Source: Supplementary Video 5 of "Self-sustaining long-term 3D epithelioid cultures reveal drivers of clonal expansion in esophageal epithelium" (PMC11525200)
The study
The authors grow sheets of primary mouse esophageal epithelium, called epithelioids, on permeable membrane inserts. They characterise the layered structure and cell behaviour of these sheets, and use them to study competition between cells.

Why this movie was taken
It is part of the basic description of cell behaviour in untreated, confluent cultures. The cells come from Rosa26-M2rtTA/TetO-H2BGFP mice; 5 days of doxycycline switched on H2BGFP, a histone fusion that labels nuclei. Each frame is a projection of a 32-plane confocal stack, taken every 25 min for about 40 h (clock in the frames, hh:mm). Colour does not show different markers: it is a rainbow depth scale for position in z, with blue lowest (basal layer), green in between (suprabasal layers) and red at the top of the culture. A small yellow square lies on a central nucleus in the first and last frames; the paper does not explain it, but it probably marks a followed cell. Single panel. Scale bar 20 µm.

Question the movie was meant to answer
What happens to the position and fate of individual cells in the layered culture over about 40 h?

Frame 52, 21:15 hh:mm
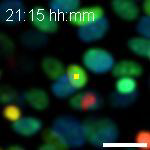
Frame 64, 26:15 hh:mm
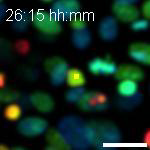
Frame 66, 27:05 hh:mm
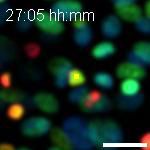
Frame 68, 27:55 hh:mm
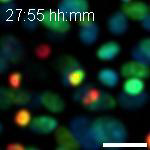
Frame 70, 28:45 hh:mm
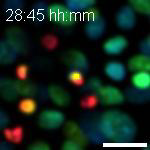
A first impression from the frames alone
Mitotic chromatin reads higher than the basal nucleus before division, and some daughters read deeper again afterwards. Near the upper edge, the basal nucleus reads at the lowest level at 21:15. Its anaphase plates read clearly higher at 22:30, and the daughters return to basal depth by 23:45-25:50. The marked cell's neighbour reads higher as a metaphase bar at 26:15 than as an interphase nucleus at 25:50, and its daughters sink over the next hours. The bright compact nucleus changes less, so shared focus drift is not the whole explanation. Rounding cells in other epithelia can move chromatin away from the basement membrane. If that happens here, a dividing basal cell briefly enters suprabasal space and its daughters must re-settle, a possible moment for fate choice or for pushing on the cells above. Brightness-dependent depth coding of condensed chromatin is the main alternative.

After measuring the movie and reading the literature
Dividing basal nuclei briefly read higher, then settle
In cultured mouse esophagus, the chromosomes of seven of nine dividing bottom-layer cells read clearly higher in a depth colour code for about half an hour, and nearly all daughter nuclei soon read low again, as ordinary cell rounding would predict.

The test that would settle this, chromatin height in raw stacks with a membrane label, cannot be run here. What can be tested is the depth colour.

Basal nuclei in these epithelioids read blue, meaning low. The first reader saw dividing chromatin turn greener, meaning higher, and the daughters turn blue again. The colour is treacherous, because the whole field jitters bluer and greener between frames and some of the cited contrasts rest on that. I therefore subtracted the shared shift of 8-10 interphase nuclei per movie.

Nine divisions in three movies were then measured with one fixed rule. All nine shift upward, seven of them by about 0.09-0.16 on the green/(green+blue) index; interphase nuclei reach 0.10 in about 1% of single frames. Five of the nine come from Supplementary Videos 3 and 4. Two are weak. The rounded neighbour of the marked cell rises by only 0.02 against its own baseline, and one Video 4 cell by 0.06 once its anaphase plates are included. Thirteen of fifteen daughters later read within 0.06 of their mother or lower; the other two overlap green nuclei. Most return within 50-75 minutes, not hours.

Brightness is the serious rival, since condensed chromatin is brighter. In a simple rendering model brightness hardly changes the colour ratio, and dim divisions shift too. However, divisions that brighten more tend to shift more, although not significantly (Spearman 0.55, p=0.12, n=9). An unknown display non-linearity therefore stays possible.

The best explanation is ordinary mitotic rounding: a taller cell with an often upright or tilted chromosome plate at mid-height (the plate in Video 3 is blue at one end and cyan at the other), followed by flattening of the daughters. The model needs about 1-3 µm of rise, or merely a taller plate with an unmoved lower edge. These figures are inference from a colour bar read by eye and a 0.6 NA dry lens. Detachment, entry into suprabasal space, fate choice and pushing on cells above are all untested.

The paper half-contains the finding: its scheme draws mitotic cells rounded and teal between blue basal and green suprabasal cells, and its proliferation panel shows cyan plates, without measurement in the passages read. Apical rise and basal return at mitosis are well documented in intestinal organoids, and epidermal daughters at parental depth were reported before. This is a modest new example of known behaviour.

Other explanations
1. Brightness-dependent rendering of condensed chromatin (about 15%). For: the weak, non-significant brightness trend (0.55, p=0.12, n=9). Against: in the model, doubling brightness changes q by 0.00 and clipping by at most 0.01; unsaturated divisions B, D, I (peaks 144-178) still shift +0.09 to +0.12; daughter H1 is brighter in blue than its mother (157-167 vs about 130) after q has returned. An unknown gamma or non-linear step cannot be excluded without raw stacks.
2. Shared focus drift: large and it exaggerated the first reader's frames, but same-frame references remove it; most of what was seen in C.
3. Overlap with other nuclei: spoils late A1 and B1 and one end of the H bar; cannot explain D, E, F or A2.
4. True loss of basement-membrane contact with re-insertion (about 7%): untested; geometry suffices.
5. Oblique division with one daughter rising: the sister differences in H (0.11) and C (0.07) leave it open for those two, but H2 has a second dim nucleus beside it.

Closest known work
Nearest: PMC5702049 (passages read): H2B-GFP intestinal organoids; nuclei move apically at mitotic entry, cells round, keep a basal process, daughters return basally. Same reporter type and sequence; a columnar simple epithelium with membrane markers and a larger movement. 
PMC12324399 (passages read): apical translocation with near-complete loss of basal volume, then daughter re-insertion, in intestinal organoids and a vertex model; calls the shape change conserved in proliferating epithelia.
PMC5033459 (passages read): H2B-EGFP mouse epidermis in 4D; daughters in dorsal and ear skin lie at the parent's depth, oblique divisions in paw and tail. Agrees with return; no transient rise in the passages read.
PMC4783901 (passages read): some mitoses suprabasal in human skin and skin equivalents; fixed tissue, different claim.
PMC6592681, PMC8163813: search listings only, not opened.
Left as new: only a small, colour-based example in stratified esophageal culture.

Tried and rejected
Raw hue without drift correction: dominated by focus jitter. Linear per-frame calibration: unstable, replaced by median offset. A first track of mother A jumped to a green nucleus and was redone. The first summary of seven divisions left out some late-mother and anaphase frames by hand; it was replaced by a uniform window and nine divisions, which lowered F from +0.12 to +0.06. A possible further division in Video 4 near 23:20, lying under the clock region, was not measured. Brightness as sole cause: disfavoured, not excluded.

